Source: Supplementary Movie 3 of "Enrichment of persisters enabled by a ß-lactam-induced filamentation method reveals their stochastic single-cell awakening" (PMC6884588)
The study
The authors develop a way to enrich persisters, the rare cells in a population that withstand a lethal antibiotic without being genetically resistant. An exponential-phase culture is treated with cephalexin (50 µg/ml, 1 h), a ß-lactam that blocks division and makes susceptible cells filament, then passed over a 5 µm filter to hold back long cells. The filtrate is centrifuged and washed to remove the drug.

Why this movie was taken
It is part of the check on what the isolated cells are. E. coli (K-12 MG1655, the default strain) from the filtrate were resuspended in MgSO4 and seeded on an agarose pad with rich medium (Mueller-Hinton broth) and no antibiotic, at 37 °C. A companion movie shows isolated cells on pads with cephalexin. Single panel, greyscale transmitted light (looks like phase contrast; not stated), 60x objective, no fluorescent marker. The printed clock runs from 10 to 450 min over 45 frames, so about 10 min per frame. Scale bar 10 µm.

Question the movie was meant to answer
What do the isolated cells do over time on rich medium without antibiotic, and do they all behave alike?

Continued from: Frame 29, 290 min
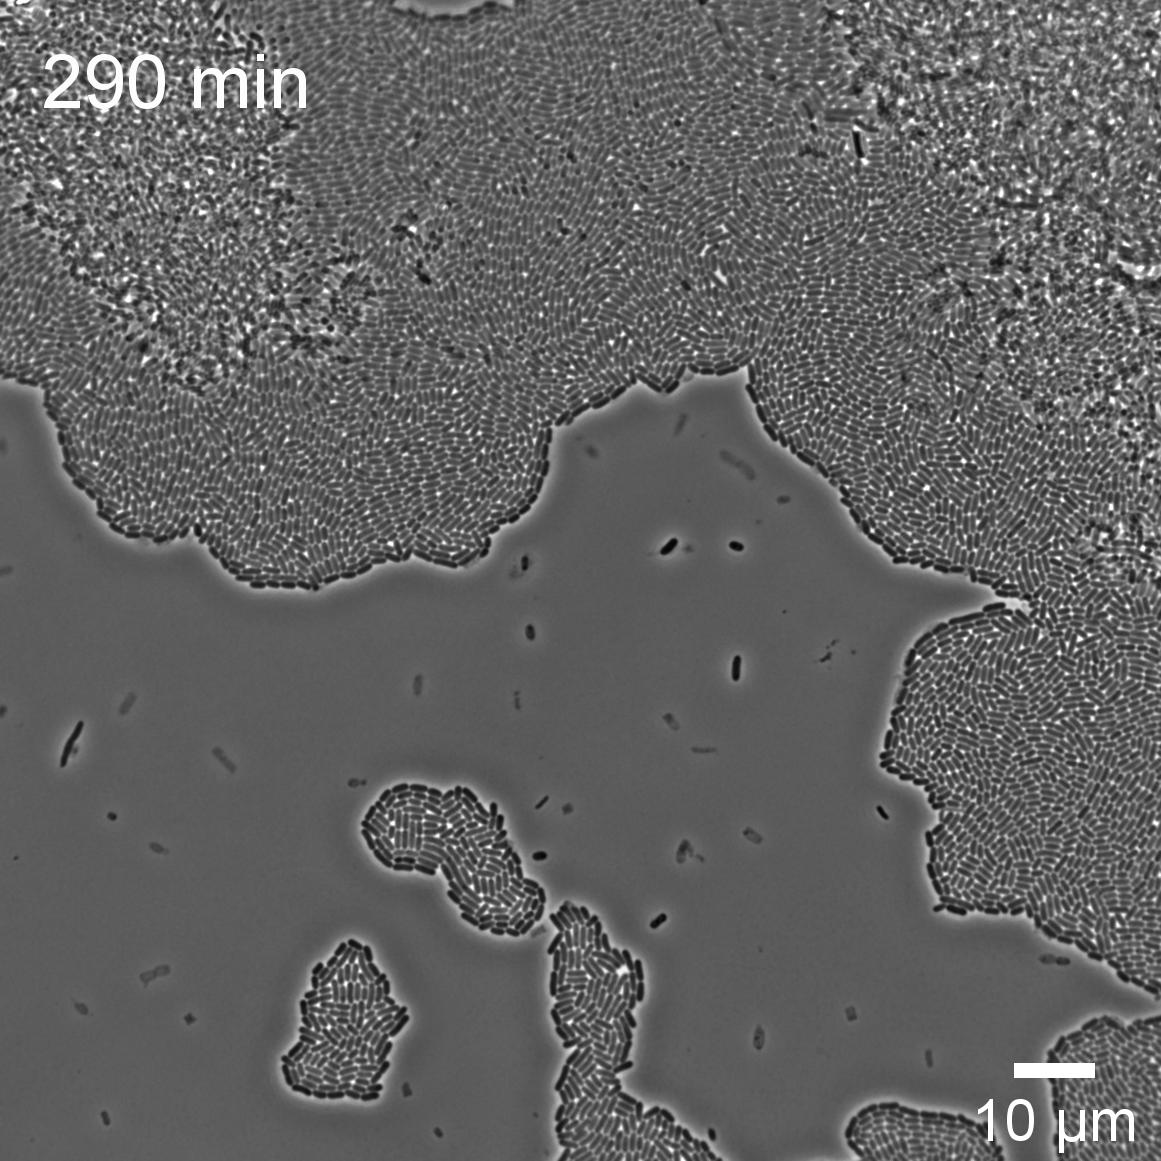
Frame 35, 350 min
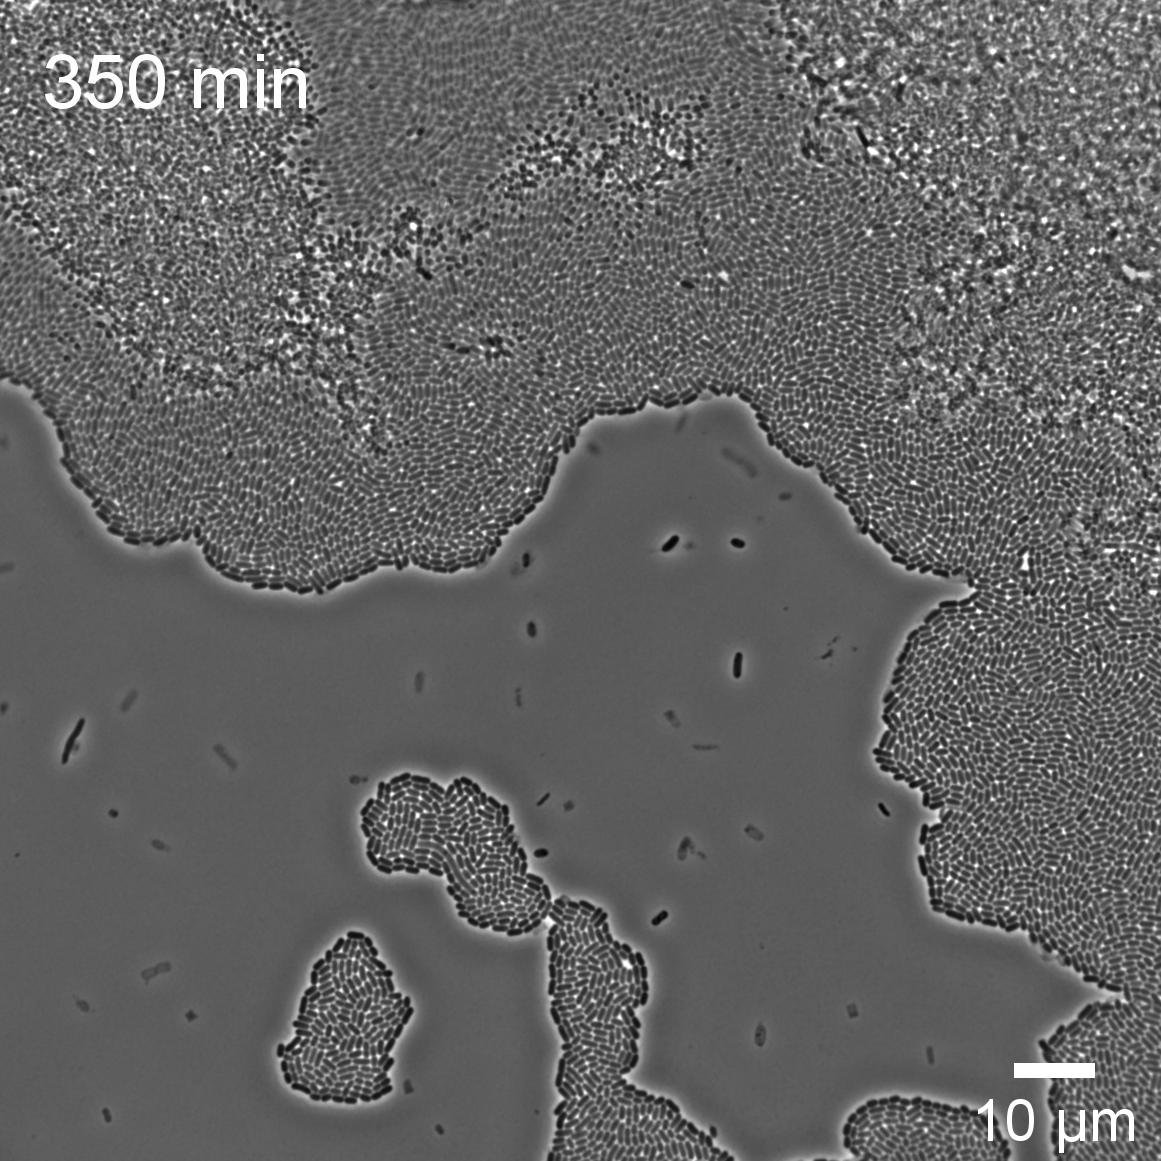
The population is now close to growth arrest: the isolated small colony covers only about 13–15% more area after an hour, so doubling would take about five hours, against about 100 minutes before. Most of the spread comes early. The cleft between the upper sheet and the right-hand colony closes by several micrometres before about 320 minutes, then nearly halts, while the lower cleft still closes by about 3 µm after that. Cells become stubbier throughout, so division still outruns elongation. This reductive division is typical of *E. coli* entering stationary phase, probably as nutrients or oxygen run short across the pad.

Residual growth still builds pressure where cells cannot slide outward. A new stacked patch appears inside the upper sheet by 300 minutes, then extends as an arc toward the left-hand stack. Edge cells smooth the notched upper front, and two small colonies come into contact.

The exposed silent rods do not lengthen, including those that grew slowly before 180 minutes. The dense cell inside the upper-right sheet is still undivided and now nearer 3 µm. With even the revived lineages stopping, this no longer tests viability.

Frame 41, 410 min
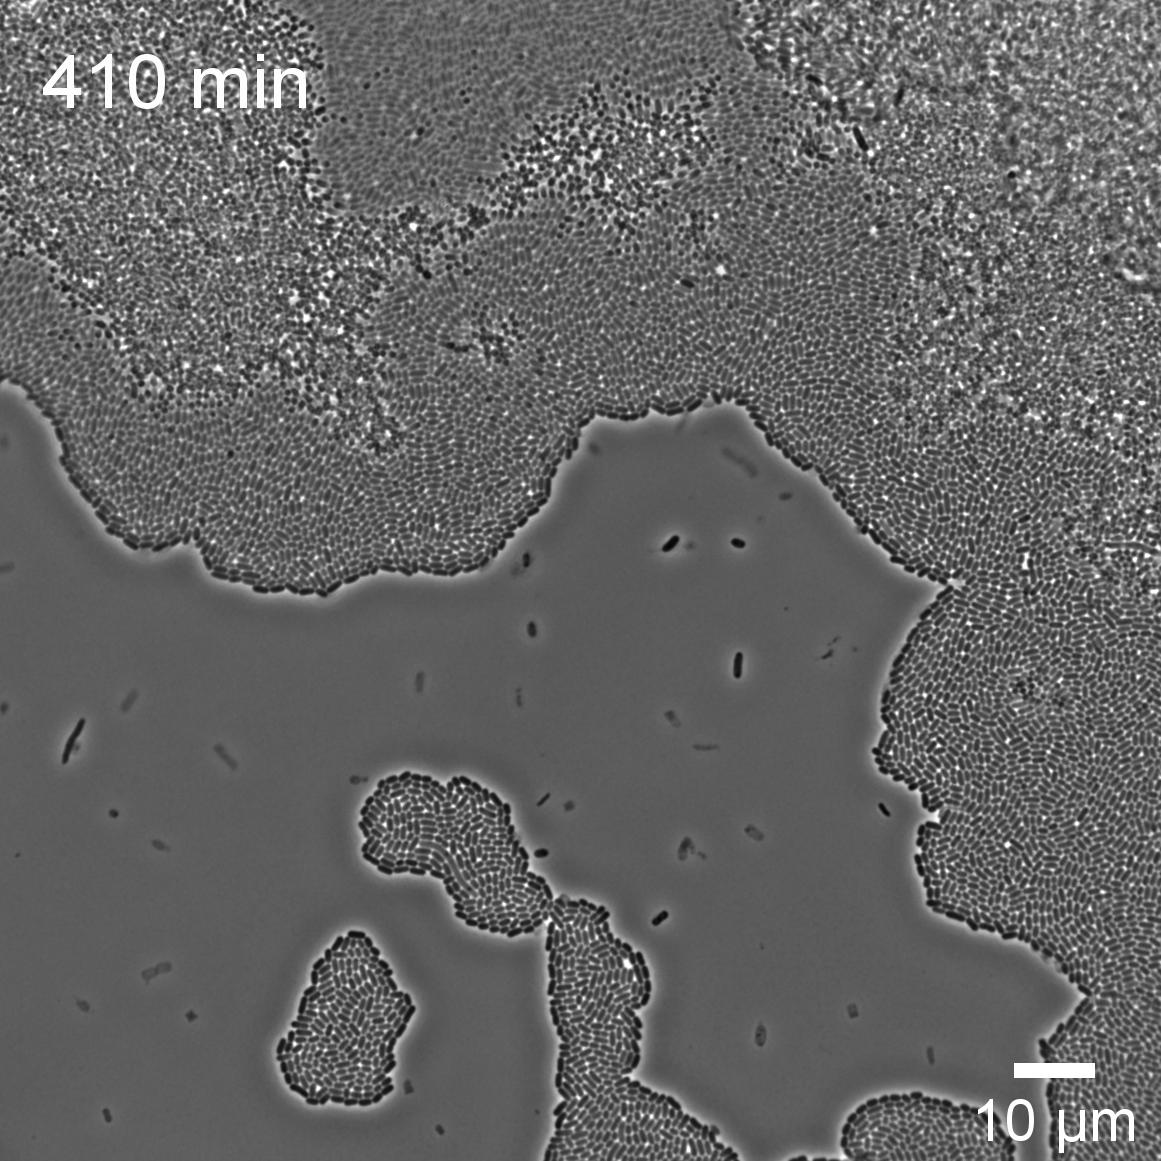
The population is nearly arrested, but a trickle of growth continues and goes increasingly into thickness. The isolated colony gains only about 5% in area over the hour, and the broad outer fronts hardly move. The clefts on the right still close by about 2 and 4 µm. Where two edges converge at a narrow angle, a tiny advance of each shifts their meeting point much further, making clefts a sensitive readout of residual growth.

Confined cells continue to buckle upward. The arc in the upper sheet broadens, small stacked patches appear beside it and inside the right-hand colony around 370–380 minutes, and the upper-right region blurs further, probably because it is several layers deep. Cells look slightly stubbier, consistent with some final divisions during entry into stationary phase; the limiting resource remains unidentified.

Exposed silent rods do not lengthen, and most keep their density. One short rod below the upper sheet has been slowly paling and shrinking since about 220 minutes, probably leaking cytoplasm, though slight defocus may add to it. Intact envelopes in the others are still compatible with dormancy or death.

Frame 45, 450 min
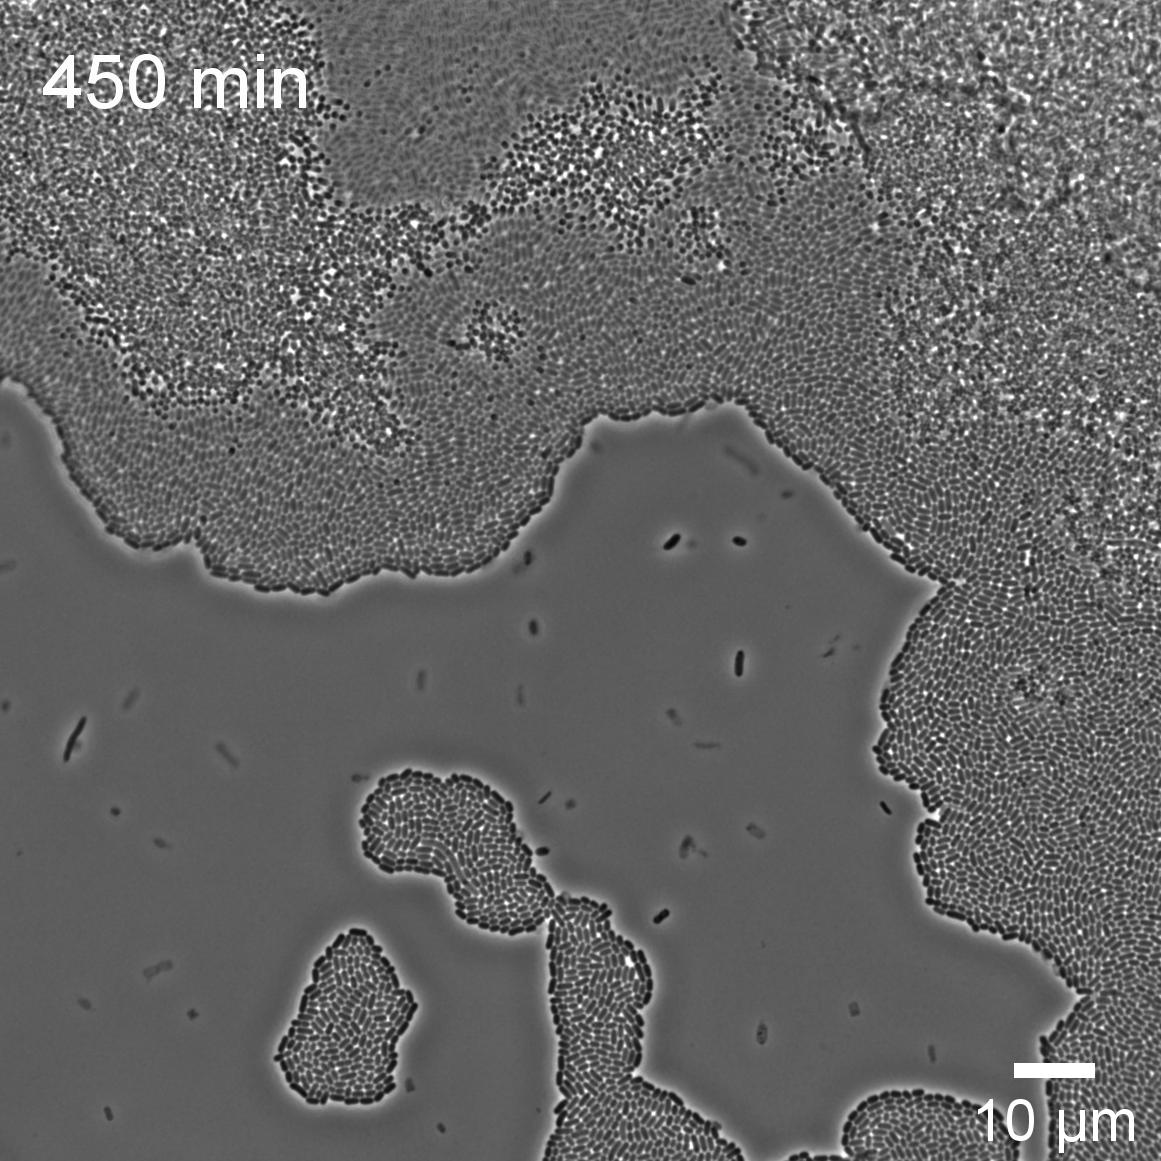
Outward growth has all but stopped, and the little that remains pushes cells out of the plane. The isolated colony gains only about 2–3% in area, the outer fronts hold, and the right-hand clefts, the most sensitive gauge, no longer close measurably. Inside the sheets, the arc thickens and small stacked patches beside it gain cells. Slightly shifted focus sharpens these patches, but their added cells suggest real buckling, from residual elongation or slow relief of stored pressure. This fits stationary-phase entry, though the limiting resource is unknown.

The dense arrested cell beside the upper-right stack pales abruptly between 430 and 440 minutes, leaving a faint outline in place. It probably lysed, though burial or the focus shift could contribute.

No exposed silent rod has divided. Three of the most conspicuous had lengthened before 180 minutes and then stopped; others never changed length, and at least one has paled. Drug-free medium thus revealed prompt growers, late growers, cells that collapsed after enlarging, cells that lengthened but never divided, and rods silent for over seven hours. Only the dividing lineages have proved themselves viable; the arrested elongators were at least active for a time, and the silent rods may be deeply dormant or dead, which needs a viability test.

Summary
Cephalexin blocks septum synthesis, so growing *E. coli* filament and lyse, while short cells pass the filter. At 10 min the filtrate holds compact dense rods and pale bodies, probably lysed ghosts. On drug-free rich medium, some rods elongate within 20–30 min and divide by about 40 min, mostly at ordinary lengths, so division has recovered; one late rod reaches almost 9 µm first. Others start later and slowly, and two growing cells collapse, one by 80 min and another by 130. Several rods lengthen 1.3–1.7 times without dividing and stop, most between 140 and 180 min. Early lineages double in area about every 19 min until 130 min and every 26 by 180. They then slow pad-wide, to area doublings near 40 min by 240 and 100 min by 290, and outward growth nearly stops by 350–450 min. Cells shorten as division outruns elongation, which fits entry into stationary phase, probably from falling nutrients or oxygen. From about 190–200 min, crowded interiors buckle into extra layers. Many dense rods never grow, and some are buried.

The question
The isolated cells do not behave alike. Of roughly 60 dense rods, about 40% found dividing lineages and about half elongate at all, less than a plain reading of the movie's caption (most cells reinitiate growth) suggests. The rest enlarge and collapse, lengthen and arrest, fade, or stay silent; the pale bodies stay inert. The frame at 10 min shows the starting mixture, 130 min shows colonies, four-cell groups and unchanged rods side by side, and 240–450 min shows exposed rods still undivided. The movie therefore answers clearly that behaviour differs, but only partly what the cells are. Division proves viability, yet prompt growers could be reviving persisters or active short cells that escaped filtration. In the companion movie on cephalexin, all seven isolated cells keep their length for 330 min, whereas active cells would filament, which favours persisters, though seven is few. Silent rods could be dormant or dead, and late crowding weakens their silence as evidence.

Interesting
Some dense compartments beside or at the end of ghosts grow: two have four cells by 130 min. Another lengthens from 1.9 to 2.7 µm by 140 min and then stops. A sealed septum may have protected a living sister when its neighbour lysed. The growth is clear, the shared origin only plausible. Filming through cephalexin treatment and filtration, with a membrane dye, would test it.

Some cells collapse or arrest after resuming growth, suggesting that wall damage or bound drug acts late; after ampicillin, a small share of persisters likewise grow but fail to divide, often losing membrane integrity (PMC10090945). I am confident of the events but unsure of the cause. Osmotic support, longer washing and untreated filtered controls would help separate the explanations.

Small and large colonies slow together, pointing to a shared pad-wide limit, while stacking begins in the largest interiors, suggesting pressure from crowding, which is known to drive this transition in E. coli (PMC4208374). I am fairly confident of both patterns and less sure of the mechanisms here. Sparser seeding, oxygen sensors or medium perfusion would test the limit; confocal imaging with varied agarose stiffness would test buckling.

